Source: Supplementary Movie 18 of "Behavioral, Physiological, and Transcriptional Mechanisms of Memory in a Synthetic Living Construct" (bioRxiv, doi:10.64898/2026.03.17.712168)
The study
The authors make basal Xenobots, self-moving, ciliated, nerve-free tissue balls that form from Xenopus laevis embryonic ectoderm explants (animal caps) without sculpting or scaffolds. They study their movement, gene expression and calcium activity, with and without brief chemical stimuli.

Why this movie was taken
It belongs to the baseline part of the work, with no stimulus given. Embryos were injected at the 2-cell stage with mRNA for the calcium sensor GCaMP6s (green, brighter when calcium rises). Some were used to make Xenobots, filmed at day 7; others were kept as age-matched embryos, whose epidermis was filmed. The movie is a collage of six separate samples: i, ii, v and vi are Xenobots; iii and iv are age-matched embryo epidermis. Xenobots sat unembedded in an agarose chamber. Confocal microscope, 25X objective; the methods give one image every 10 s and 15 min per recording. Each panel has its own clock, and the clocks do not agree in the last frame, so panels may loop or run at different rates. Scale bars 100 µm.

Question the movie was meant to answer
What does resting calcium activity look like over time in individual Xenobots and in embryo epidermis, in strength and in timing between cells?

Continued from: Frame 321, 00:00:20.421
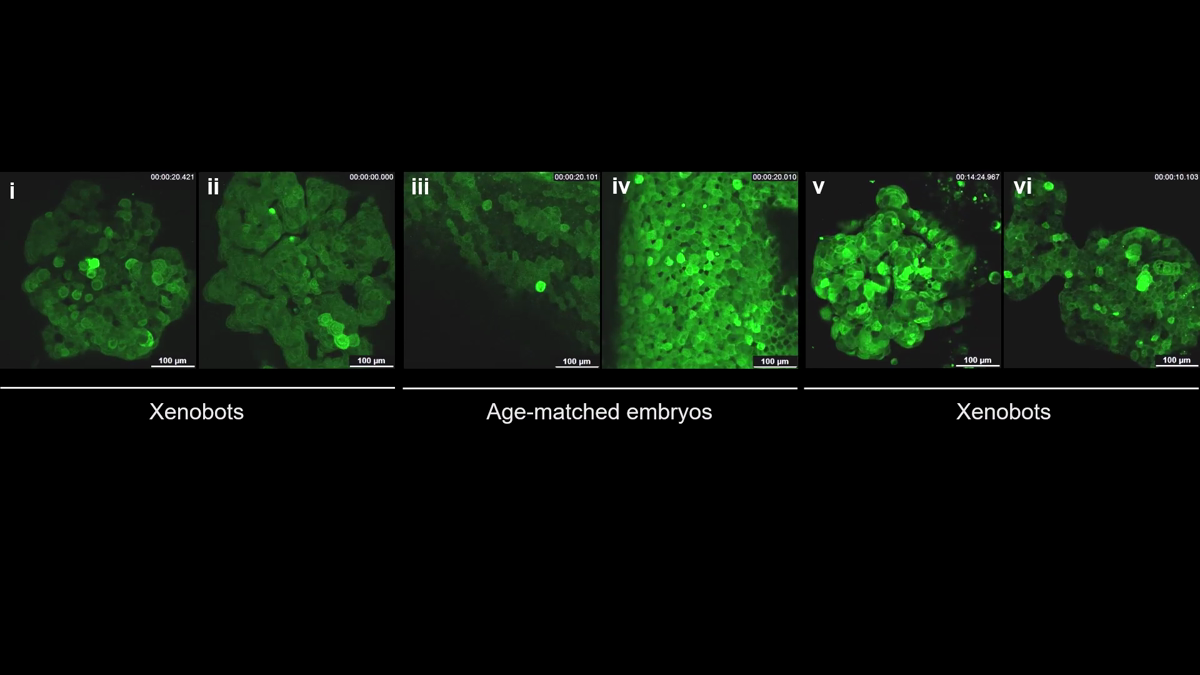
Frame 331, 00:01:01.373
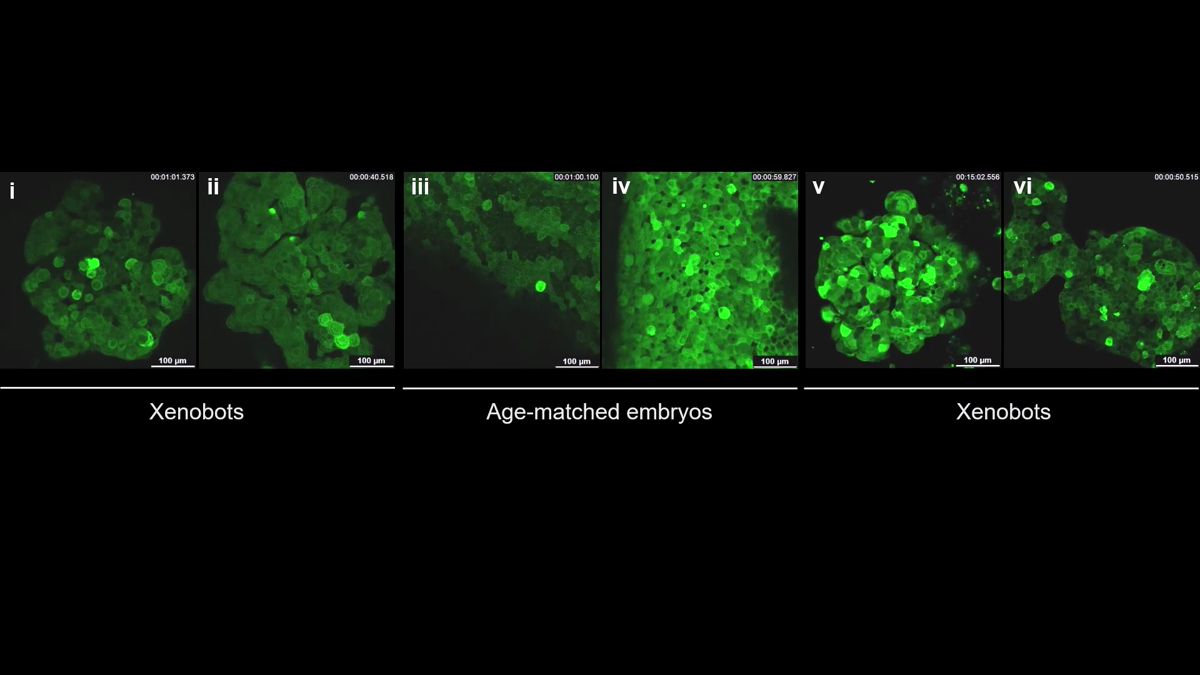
Xenobot v is recruiting calcium activity in a local group of cells while a long-lived signal weakens elsewhere. Cells just below its uppermost bud are dim at 14:25 on its own clock, one patch is moderately bright at 14:43, and by 15:02 that patch is saturated and an adjoining region is lit. This stepwise build-up fits sustained calcium entry or store release reaching neighbours through gap junctions or ATP, though independent firing remains possible. A polygonal lower-left cell switches on by 14:43 and stays bright at 15:02. The wedge left of the cleft loses brightness by 14:43, so high sensor level alone cannot explain its plateau. The Xenobot also shifts slightly by 15:02, so some changes there could be cells entering focus.

The early replays show smaller events. Xenobot ii lights one upper-right cell by 30 s, and vi lights a small lower cluster. Epidermis iii is not wholly quiet, since one upper cell dims after 20 s; iv keeps exchanging bright cells.

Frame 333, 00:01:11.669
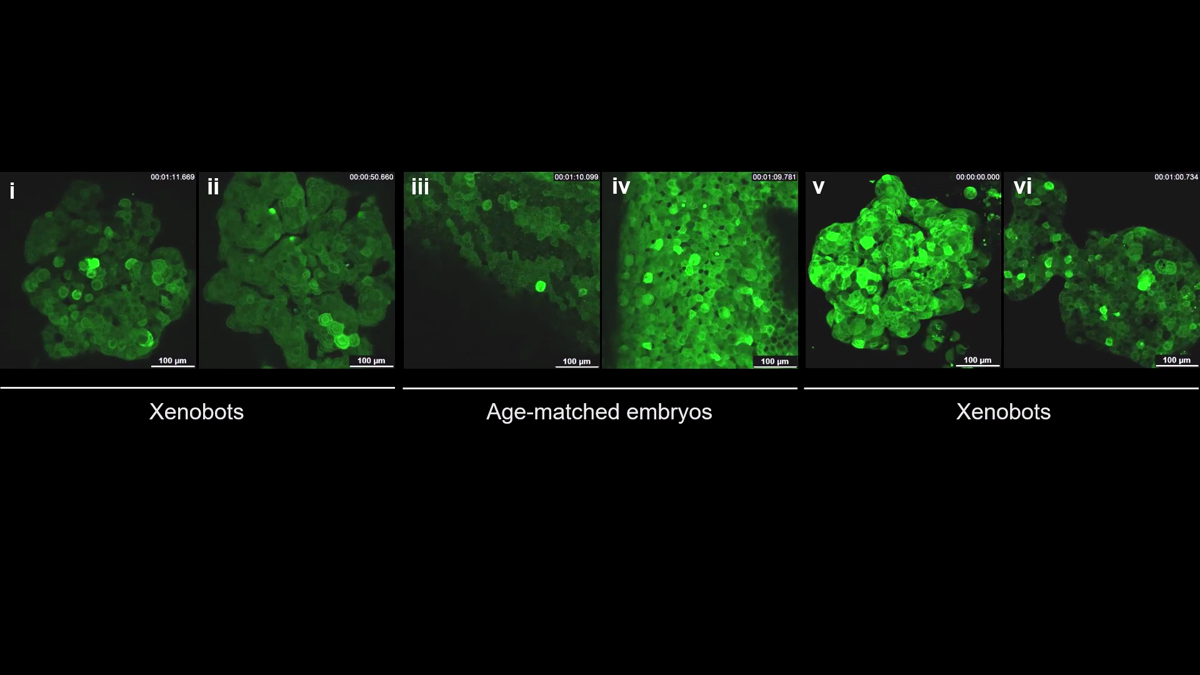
Xenobot v has only restarted, so the abrupt brightening across it is not a tissue-wide calcium wave. Comparing its two ends is still informative. The polygonal cell above the wedge left of the cleft starts saturated and is no longer bright at 15 minutes, so its calcium must have been raised at the start. The wedge itself is bright at the start and weaker, but still lit, at the end. With the dimming seen earlier, that suggests a recurrent or slowly varying calcium signal, probably on top of strong sensor expression.

Most other cells are also dimmer at the end. Bleaching, a falling resting calcium level or altered focus could each explain this. The Xenobot has also shifted and its outline differs, so slow movement or tissue rearrangement makes cell-by-cell matching uncertain.

The other panels advance by about 10 s. Epidermis iv exchanges a few bright cells, while i, ii, iii and vi barely change, consistent with sparse, local resting activity.

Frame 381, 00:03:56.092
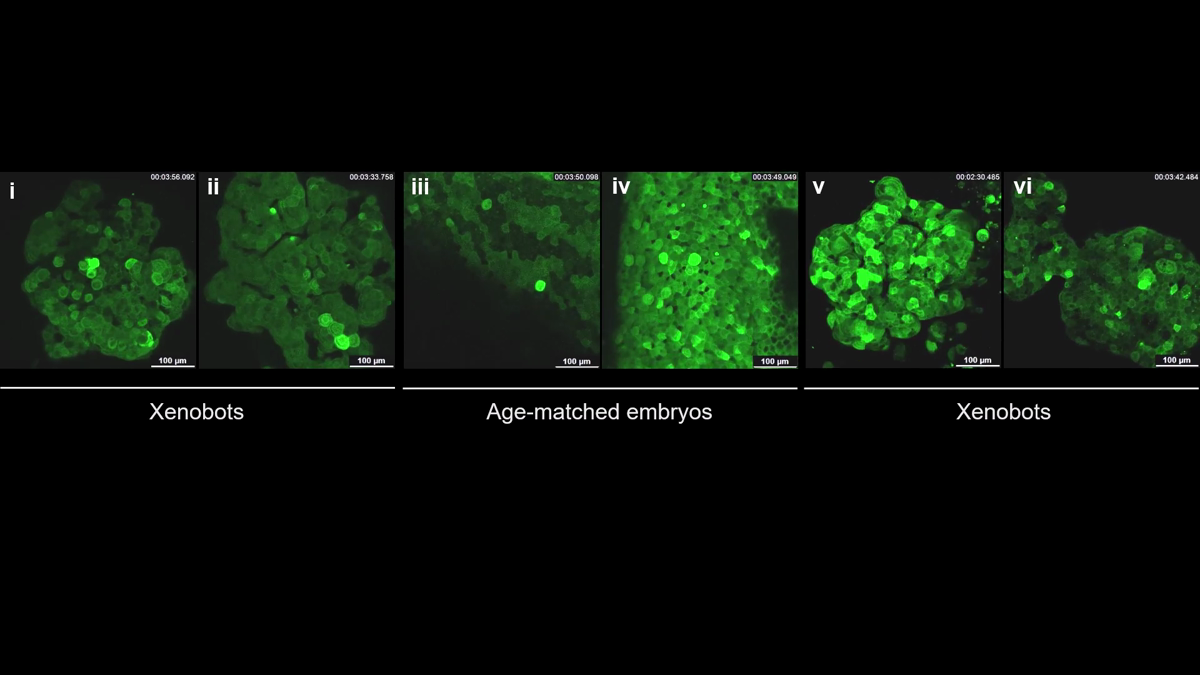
Xenobot v holds one long calcium signal while neighbouring cells fire briefly, a denser view of its already seen opening minutes. The wedge left of the cleft stays lit from 0:00 to 2:30 on its own clock, yet the polygonal cell above it falls by 0:37 and then flickers, so its high calcium is not shared by that neighbour. To the right, the lit area broadens by 0:47, more than halves by 1:34 and then changes shape at every sample. This looks like successive cells taking turns, through weak coupling, ATP or chance; no front is resolved.

Xenobot i is briefly active at several separate places: the rounded cell left of centre is saturated from about 1:32 to 1:52, an arc-shaped cell right of the cluster peaks near 2:03, and a small lower-right cell switches on at 2:03 and takes over a minute to fade. The slow falls suggest slow pumping or lingering entry.

In vi, an edge cell saturates from about 1:21 to 2:01 without its neighbours, while the central patch changes only slightly in size.

Loose rounded cells beside v come and go by 1:16; probably they drift, perhaps in ciliary flow, rather than signal. Epidermis iv keeps exchanging bright cells, while ii changes little.

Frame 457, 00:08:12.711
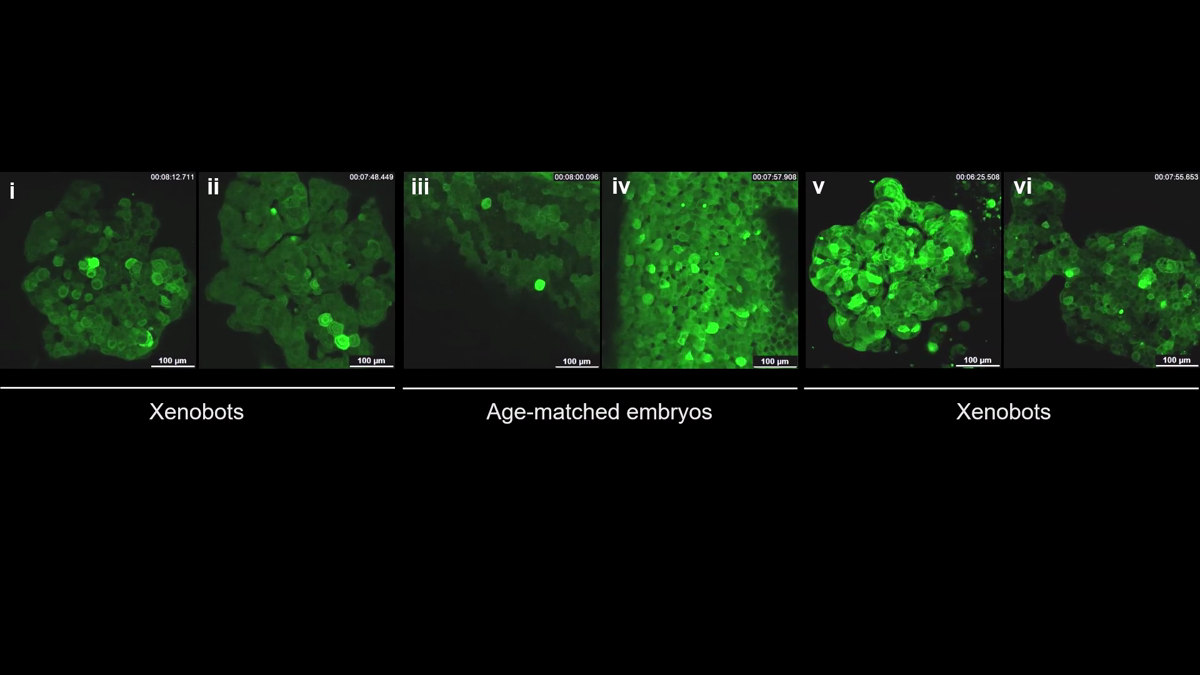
The long-lived calcium signal in Xenobot v is recurrent rather than one unbroken plateau. The large patch left of the cleft is still strongly lit at 3:08 on its own clock and falls by 3:45. From 3:55 a smaller wedge within the same area is bright again, and it stays lit to 6:25 while the area adjoining it remains dimmer. This region probably clears calcium, then renews entry or store release in only some of its cells.

On v's upper right, activity extends from about one cell at 2:30 to a row of adjoining cells at 3:08, then shrinks by 3:45. Gap-junction or ATP recruitment would fit, though independent firing is not excluded.

The quiet Xenobots also fire. One upper cell in i saturates at 4:06 and is fading by 4:37, starting in the same image as the distant rounded cell. In ii, a group on the upper lobe spanning about 60 µm lights at 6:06, peaks near 6:26 and is nearly gone by 7:07. It lies on the other side of the persistent spot from the cells that light later, near 11–13 minutes, so different cells of that lobe fire each time.

In iii, the brightest cell loses about a third of its signal around 7:10 and regains it by 7:40, so part of its brightness is calcium. Epidermis iv keeps exchanging bright cells.

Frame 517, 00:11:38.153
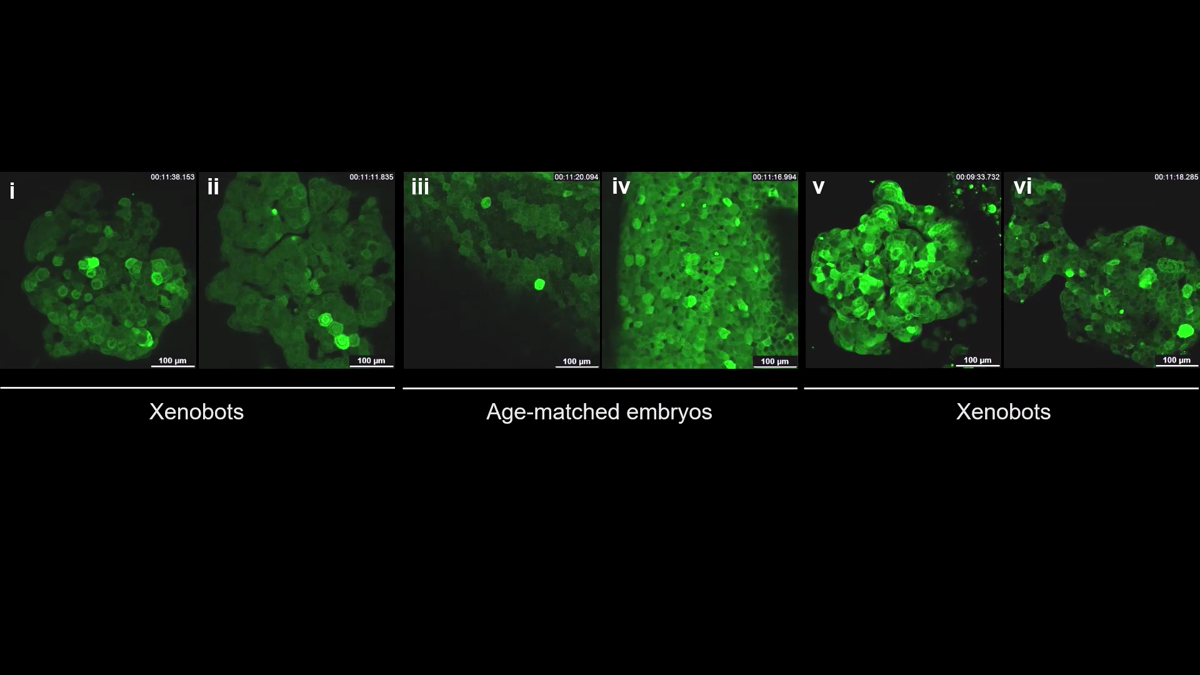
Long-lived calcium sites on the two sides of Xenobot v's cleft change on separate schedules, so no common clock drives them. Left of the cleft, the narrow wedge stays bright while the cell adjoining it, dim since 3:45, saturates at 7:21 on its own clock, roughly doubling the lit patch; the wedge itself weakens near 8:08–8:18 and recovers by 8:37. To the right, the lit area grows from 7:12 to 7:40 and shrinks by 9:05, and across the recording the two sites do not rise and fall together. Each probably clears calcium partway and then renews entry or store release. The polygonal cell below the wedge fires at 7:03–7:12 and fades just as the cell adjoining the wedge lights, so any coupling between them does not synchronise them.

In vi, the edge cell that fired near 1:21 fires again from 10:57 without recruiting the cells beside it. A right-hand cell in i climbs from about 10:10, peaks near 10:37 and is still raised at 11:38, a rise of more than a minute rather than a flash. Epidermis iv exchanges bright cells; ii and iii change little.

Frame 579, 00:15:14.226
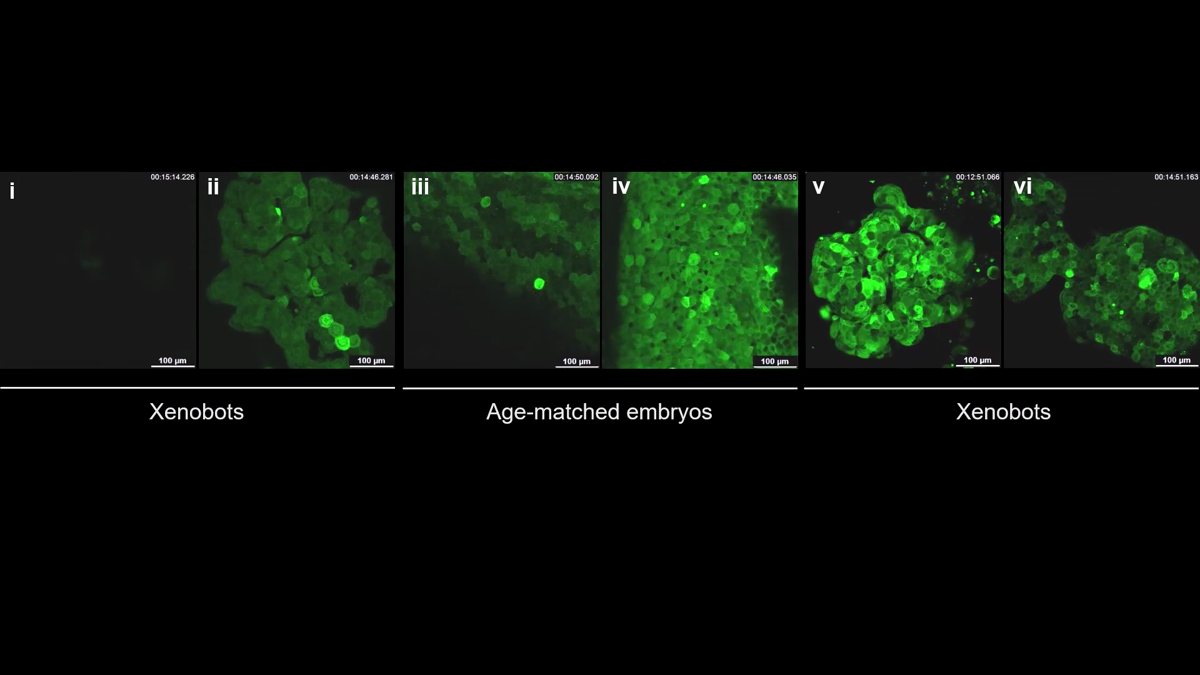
Xenobot i shows that a single resting cell can repeat its calcium rise. The right-hand cell that was bright until 11:38 fades to a low near 12:50, then brightens again from about 13:52 and more by 14:43, while the cells touching it change little. Calcium was probably pumped back down and entry or store release then renewed, with onsets about three and a half minutes apart, without effective recruitment of neighbours.

Left of centre, the rounded cell and the one above it are both dim at 11:38 and lit by 12:09. The upper one peaks first, near 11:58, and is dim by 12:50, while the rounded one peaks near 12:39; both are low by 13:31. A shared ATP or gap-junction trigger, or coincidence, could explain the overlapping start. For the rounded cell this is the third rise of the recording; its upper neighbour took no part in the first two, so any coupling is not reliable.

In ii, a mid-body group brightens near 13:04–13:34, apart from the active upper lobe. Epidermis iv's large lower cluster is lit at 13:06 and gone by 13:26, so embryo cells also fire in brief local groups. The brightest cell in iii dims again around 13:30 and recovers. Panel i's blackout is its recording ending.

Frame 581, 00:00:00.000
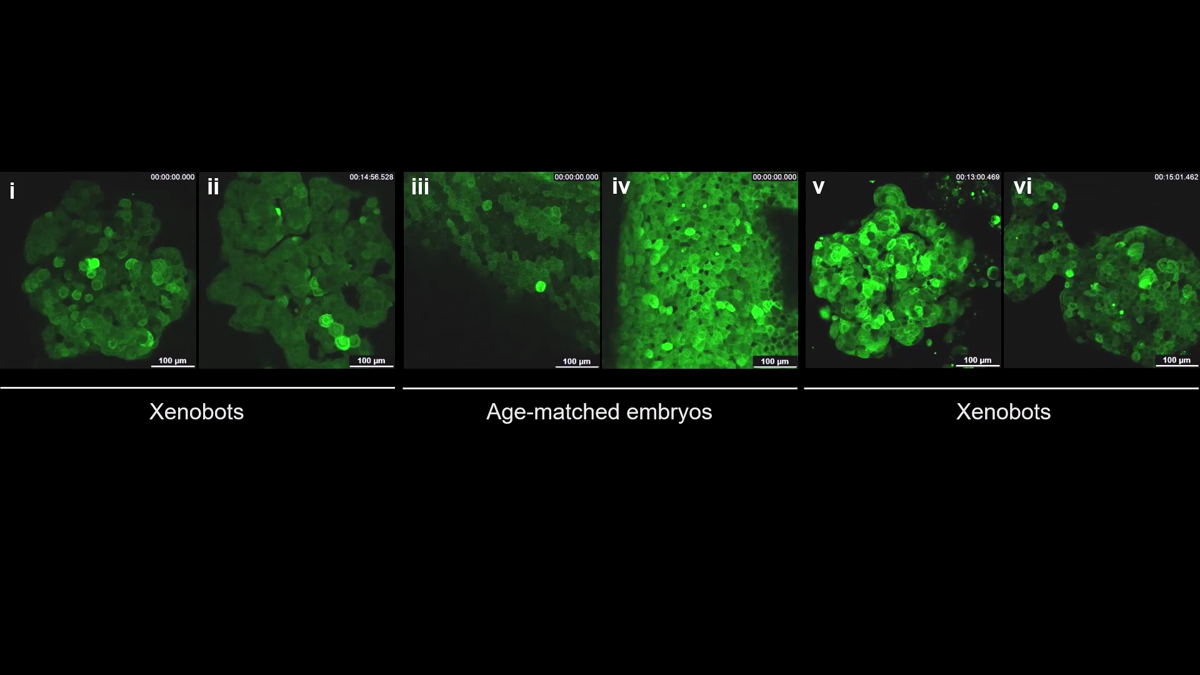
Only Xenobots ii, v and vi supply new living time, about 10 s each, and none shows a coordinated calcium rise. Xenobot v's bright set changes modestly within steady outlines, while ii's chain of rounded cells and vi's central patch hold.

Xenobot i has restarted, so its reappearance is not a response. Close up, many rounded cells fluoresce as rings around a dim interior, and one lower-right cell as a bright crescent. GCaMP6s without a targeting signal is mostly cytosolic, so the dim interiors are probably nuclei, or large vacuoles or secretory stores that exclude it. The cluster's saturated cell abuts a ring-shaped cell and dimmer neighbours; weak coupling or unequal sensor level could each keep that step sharp.

Epidermis iii and iv have also restarted. Both look brighter than at their ends, consistent with bleaching or falling resting calcium, though a focus change is possible too.

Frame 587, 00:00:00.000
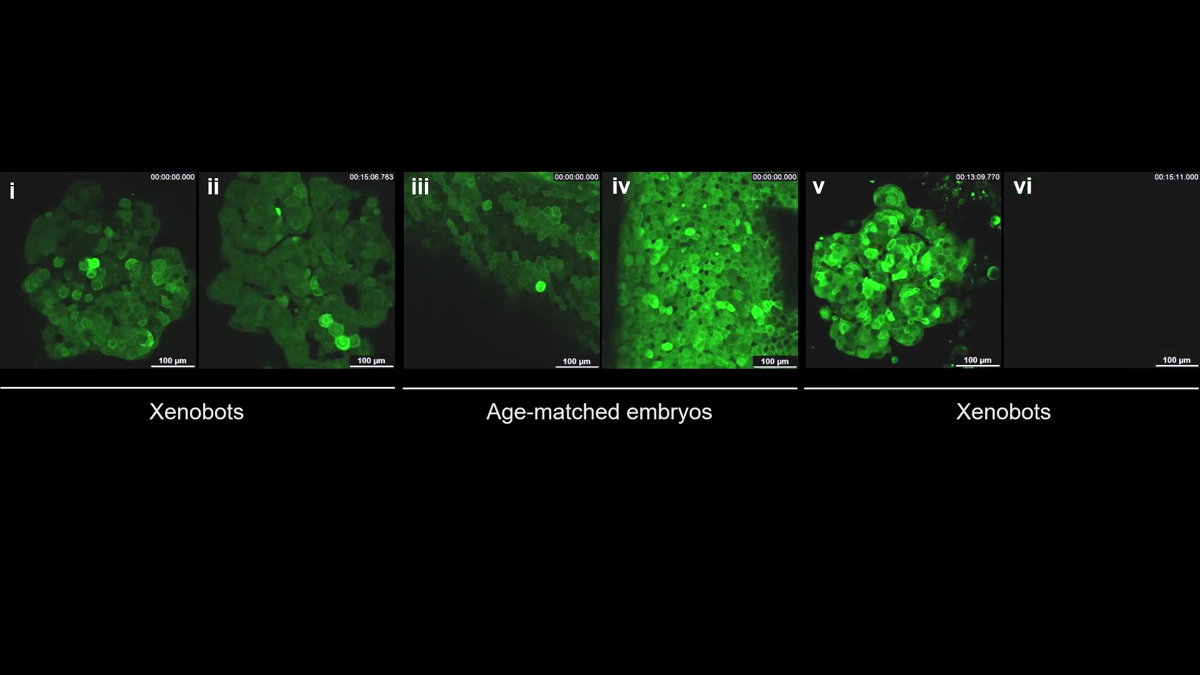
Xenobot v is still exchanging active cells within one imaging interval. Between 13:00 and 13:09 on its own clock, bright areas on its upper-left and lower lobes dim, while cells near the central cleft and to its upper right become more prominent. Because some areas fall as others rise, a general loss of signal cannot explain the change. Calcium clearance in some cells and entry or store release in others can, though slight focus shifts may contribute. No spreading front is resolved. Xenobot ii does not visibly change over its 10 s, including its chain of bright cells.

Vi's blackout is its recording ending. Just before it, close up, the central patch has a saturated lower part against a paler, textured upper part, and spans two to three times the width of nearby cell outlines. It is therefore probably a small group with unequal calcium or sensor levels, which makes my one-large-cell alternative less likely. The other panels remain at zero.

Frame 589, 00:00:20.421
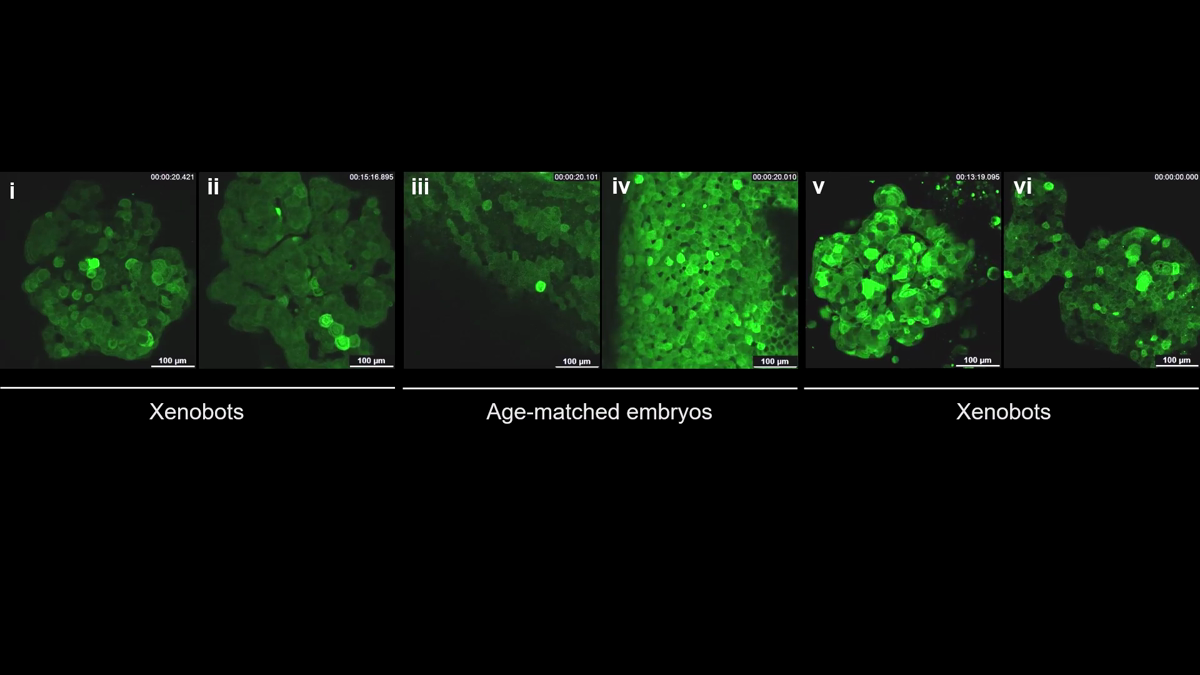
Xenobot v keeps exchanging active cells within one imaging interval, and several switch on together here. Between 13:09 and 13:19 on its own clock, an angular area left of centre becomes saturated and cells just right of the cleft are also strongly lit, so the saturated part of the body grows by about 40%. The average brightness hardly moves, so other cells must have fallen. Renewed calcium entry or store release in some cells, with pumping in others, fits; no front is resolved. Xenobot ii does not visibly change over its 10 s.

Vi's reappearance is its recording restarting. Close up, its central patch is saturated almost throughout, whereas only its lower part was saturated near the end. If these are the same cells, the upper ones lost calcium or signal independently of the lower ones, though bleaching or focus could contribute. Above it, a second patch has stepped brightness, so adjoining cells probably differ in calcium or sensor level there too. To the right, a bright cell abuts dimmer, ring-like cells; this is the cell whose dimming was seen in the earlier replay. Epidermis iv repeats its known early turnover.

